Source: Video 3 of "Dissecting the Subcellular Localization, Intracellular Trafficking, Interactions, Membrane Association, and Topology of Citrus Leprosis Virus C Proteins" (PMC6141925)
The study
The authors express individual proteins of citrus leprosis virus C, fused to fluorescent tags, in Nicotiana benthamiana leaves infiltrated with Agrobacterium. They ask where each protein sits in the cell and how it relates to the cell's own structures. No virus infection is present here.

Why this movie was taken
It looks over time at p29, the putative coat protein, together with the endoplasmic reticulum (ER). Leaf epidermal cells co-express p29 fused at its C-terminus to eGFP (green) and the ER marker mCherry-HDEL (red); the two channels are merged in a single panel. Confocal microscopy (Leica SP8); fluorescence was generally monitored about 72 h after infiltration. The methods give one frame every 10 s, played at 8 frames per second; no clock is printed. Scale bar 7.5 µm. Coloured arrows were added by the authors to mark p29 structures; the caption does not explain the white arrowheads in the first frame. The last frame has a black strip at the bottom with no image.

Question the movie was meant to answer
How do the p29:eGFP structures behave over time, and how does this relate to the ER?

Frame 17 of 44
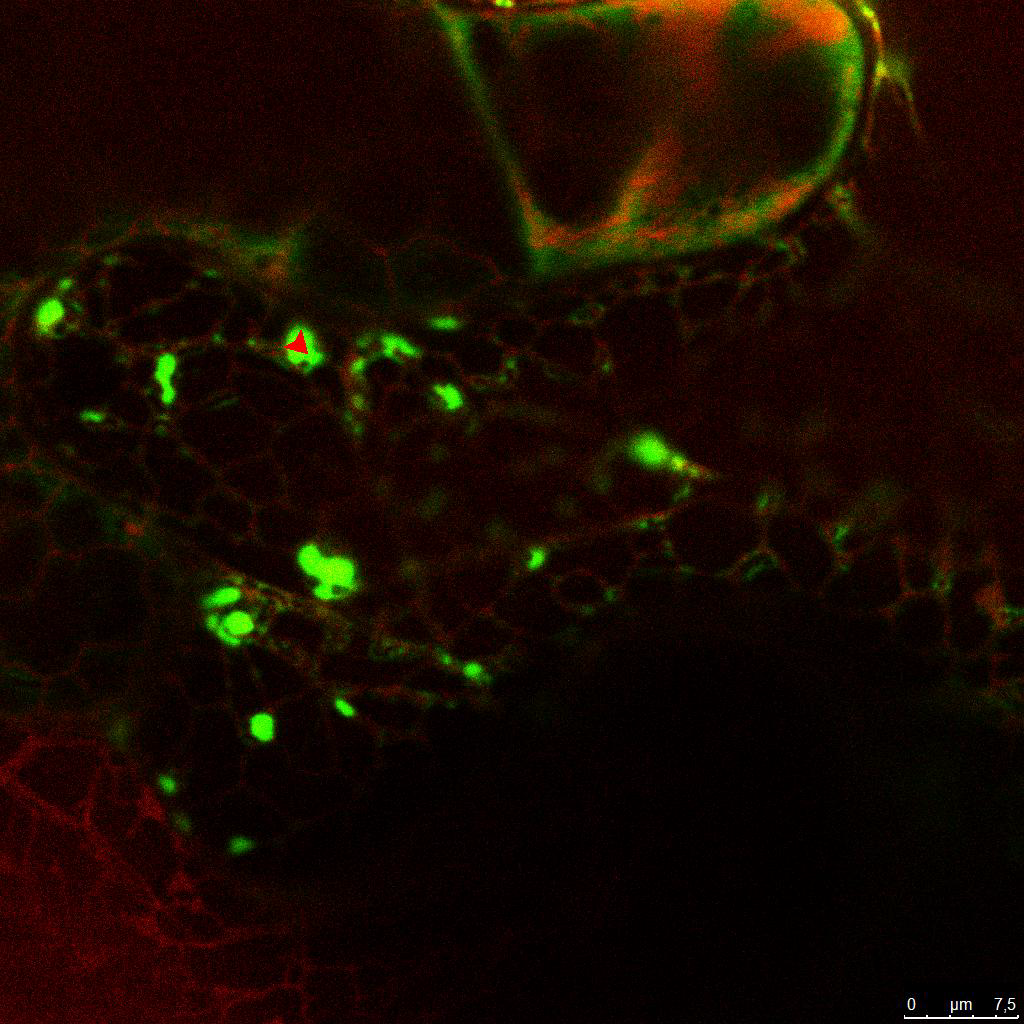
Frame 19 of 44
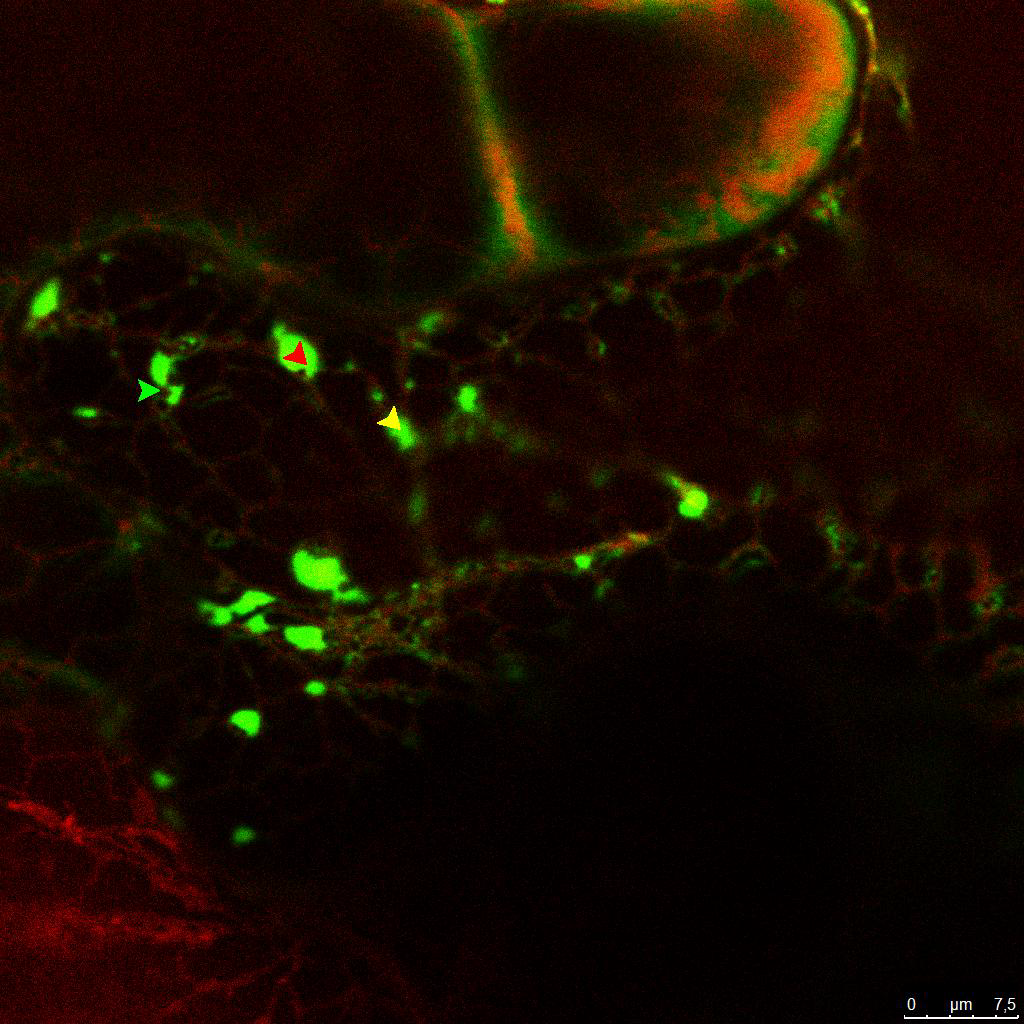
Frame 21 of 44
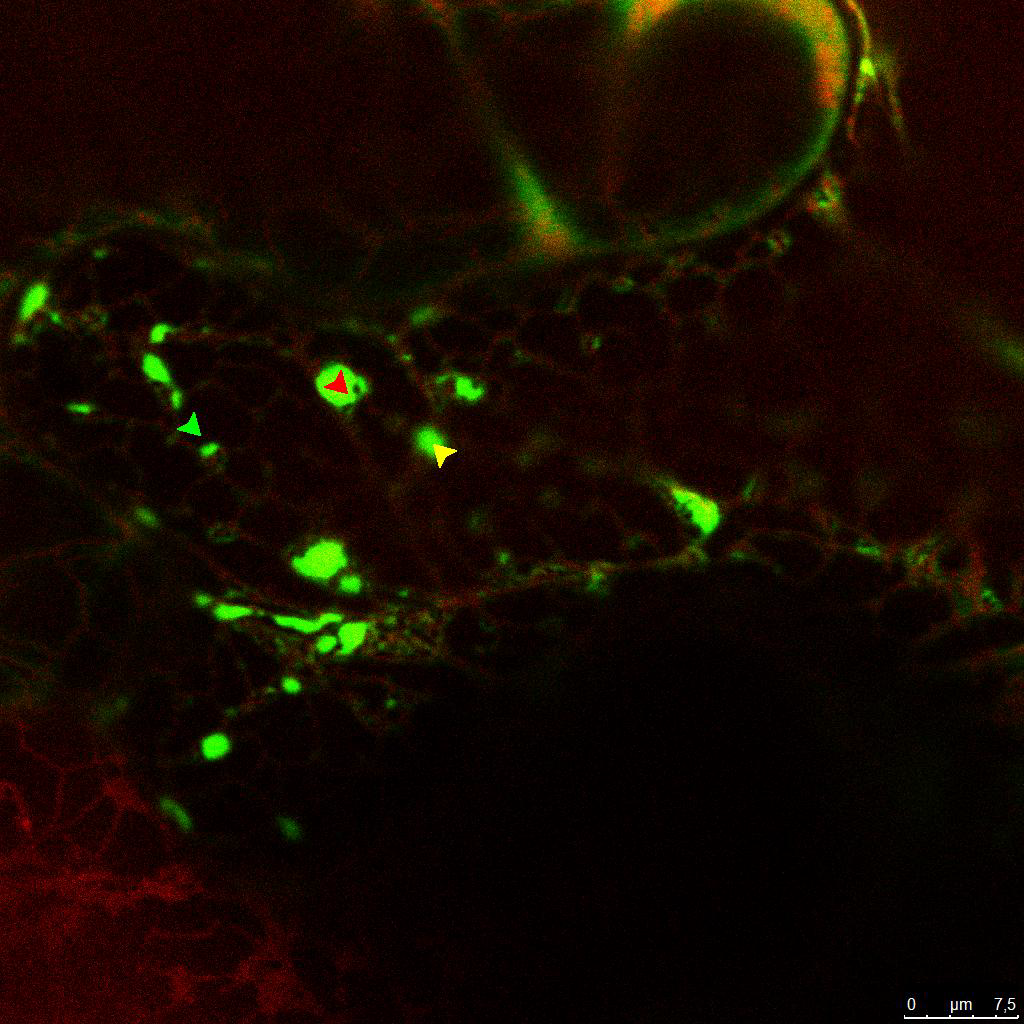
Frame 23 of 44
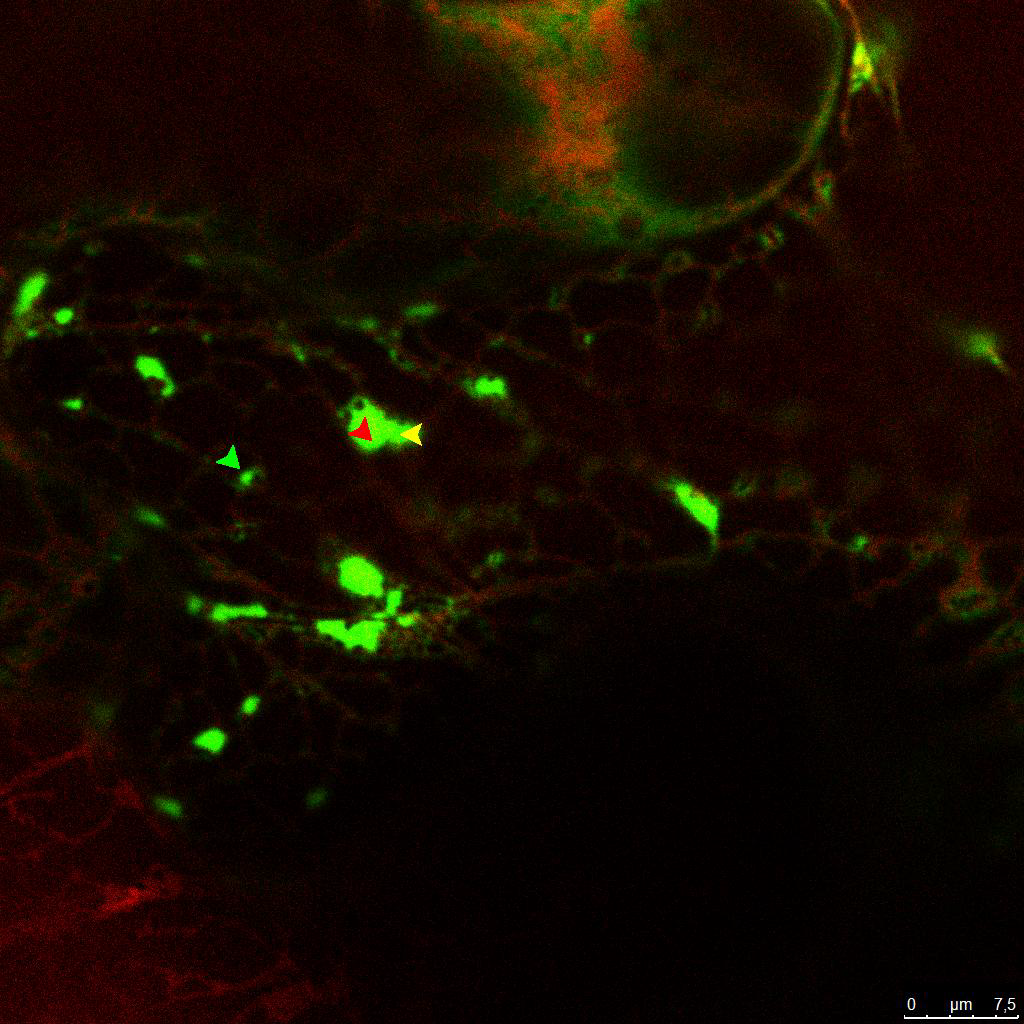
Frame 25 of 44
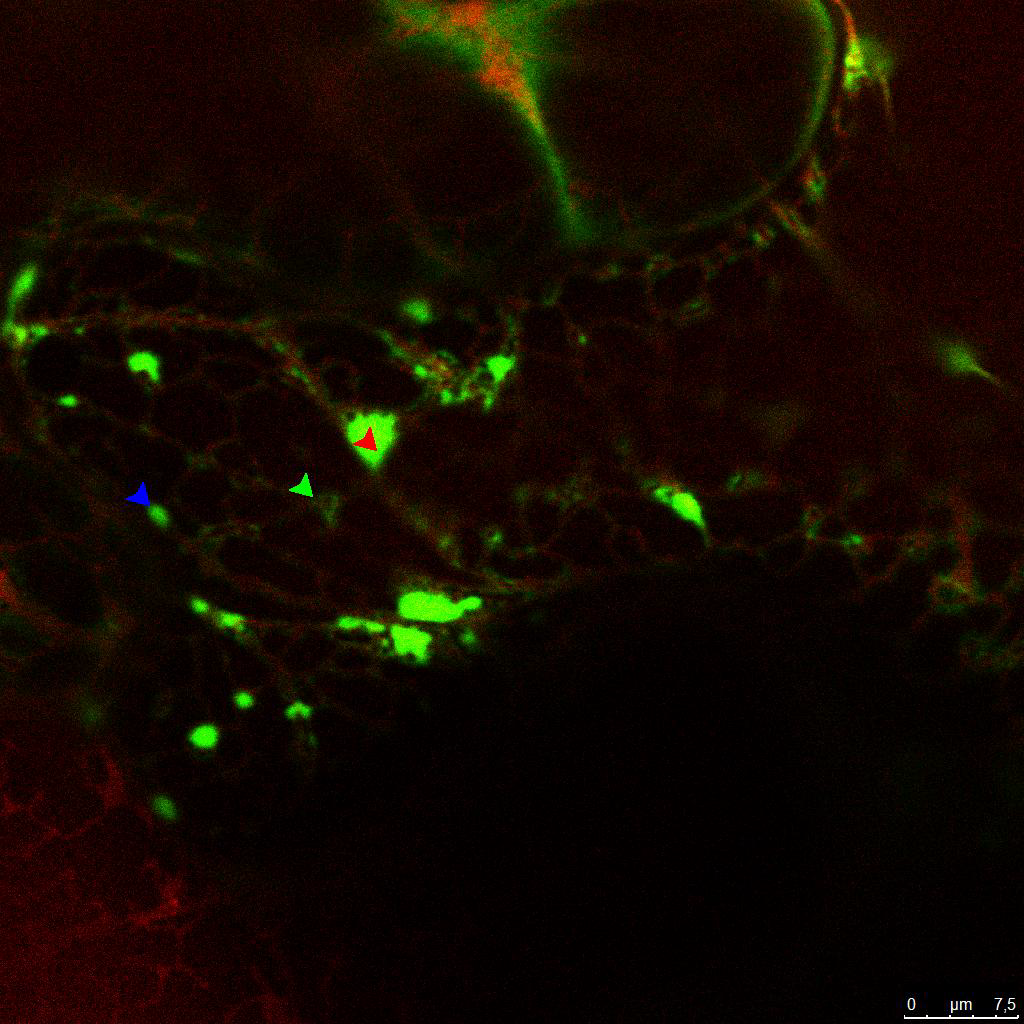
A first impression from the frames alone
A travelling p29 body parks at an ER-rich node that was there before it arrived. Seen: a small wedge rich in ER marker with modest p29 sits at this strand junction from frame 1, moving only with the slow tissue drift. A large p29 body travels toward it in frames 16-18, reaches it by frame 19 and stays to about frame 32, changing shape while material streams in along the strand. It leaves only in frames 34-38, when ER strands around it are rearranged. Inference: certain ER nodes, possibly ER-plasma membrane contact sites, capture p29 bodies. This bears more directly on the ER question than general proximity does, because the ER feature came first.

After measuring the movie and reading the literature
ER patch faded before the viral body arrived
In one event in one cell, a clump of viral coat protein rested for about two and a half minutes near a spot where a bright patch of endoplasmic reticulum (ER) had been, but that patch had faded about 40 seconds earlier and the clump arrived together with its own ER signal, so the movie does not show a waiting ER site capturing it.

What the movie cannot answer comes first: it has one candidate node and one event, no actin or membrane-contact marker, and none of the other three movies pairs p29 with an ER marker. A general claim that ER nodes capture p29 bodies is therefore untested, and in this one event its key premise fails.

Part of the observation is right. An ER-rich wedge sits at the end of a long strand in all of frames 1-13, holding its place within about 1 µm once drift is removed. A large p29 body moves in over frames 17-19, rests 0.5-1.1 µm from that place depending on the drift estimate, stays until about frame 33, and leaves in frames 34-36.

But the wedge had gone. Its red excess falls from 107 at frame 12 to 16-29 in frames 14-17, with no bright area left in four of four frames. A local drift estimate gives 22-43, reflecting a thin junction that remains. Neighbouring ER stays steady, so bleaching or general defocus is unlikely; a local lift out of focus is not excluded. The red returns with the body: a bright ER patch can be followed in frames 16-20 along a new strand, over about 5 µm. This is not just green leaking into red, because this body is redder than every other measured body in 15 of 17 frames.

Some results cut against my reading. The body does land close to the old place; a thin junction persists there; its stay is fairly long, fifth of 31 tracks; and its lasting high red would also fit an ER-rich site. In the other direction, the body rests up to 3.0 µm from the old position, and in a rough null about a quarter of ER pixels come within 1 µm of a large body during these frames.

What is seen is p29 and ER arriving and resting together, once. That a moving strand carried the body, and that the strand's end held it, are inferences. The nearest paper I opened reports fig mosaic virus nucleocapsid bodies moved passively by ER streaming, with inhibitor tests. Plant ER is also known to remodel around fixed nodes.

The source paper reports p29 moving along ER and fusing, and shows an inclusion that travels and then slows, without an ER marker. Its figure from this movie leaves out this part of the field. What is left as new is one example. A hidden anchor used by successive strands remains possible, at about one in ten, and would need SYT1 or VAP27 and actin markers to test.

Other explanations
1. The pre-existing wedge captures the body (first reader; about 5%). For: near coincidence, 0.5-1.1 µm; long stay; high red. Against: wedge largely gone in 4 of 4 frames before arrival, red arrives with the body.
2. A lasting hidden anchor (ER-plasma membrane contact or cell-edge geometry) holds successive strand ends (about 12%). For: thin three-way junction persists, two occupants in turn near one place, red stays high there. Against: body rests up to 3.0 µm from the wedge position; n = 1; no marker; 27% of sampled ER pixels come within 1 µm, and 44% within 2 µm, of a body of at least 2 µm2 in f14-35 (rough, mask may include noise).
3. Focus change hides the wedge (about 5%). For: the focal plane does change over the movie. Against: neighbouring ER steady and sharp. A lift of only this patch out of focus cannot be excluded.
4. Red in the body is only green bleed-through (about 3%). For: other saturated bodies also show red excess, median 16-32. Against: this body exceeds all others in 15 of 17 frames at similar green, and red is elongated ahead of green in f16-17.

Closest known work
Nearest: PMC4741536 (opened): fig mosaic virus nucleocapsid bodies lie beside ER and are moved passively by myosin-driven ER streaming. Same: coat-type protein bodies moving with ER. Differs: inhibitor and dominant-negative myosin tests there; another virus; no resting sites described.
PMC6141925 (opened): the source; p29 moves along ER and fuses; an inclusion slows in Fig 6a. Differs: arrival of ER together with p29 at this edge is not described.
PMC7094074 (opened, passages): plant ER remodels around fixed nodes; no virus bodies.
PMC4033215 (opened, passages): persistent ER elements and possible ER-PM anchors; no virus bodies.
PMC5100027 (opened, passages): SYT1 marks stable ER-PM contacts on stationary ER; no p29.
PMC5824935 (opened, passages): VirE2 moved along ER, including a passive model; different cargo.
PMC7922530 (opened, passages): CiLV-C2 p29 membrane association; no dynamics in the passages returned.
PMC5498070 (not opened, search result only): virus movement protein and ER/PM subdomains.
Left as new: only one observed example of p29 and ER arriving and resting together.

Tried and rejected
- Wedge waiting for the body: rejected with global and local drift.
- Bleaching or general defocus as the cause of wedge loss: control ER steady.
- Exceptionally long dwell: fifth of 31 tracks, long but not unique.
- Pure bleed-through: rejected by comparison with other bodies.
- Wall landmarks as the drift reference: they diverged, so patch medians were used.
- Automatic tracking of the S1 inclusion: failed at overlaid arrows, not used.

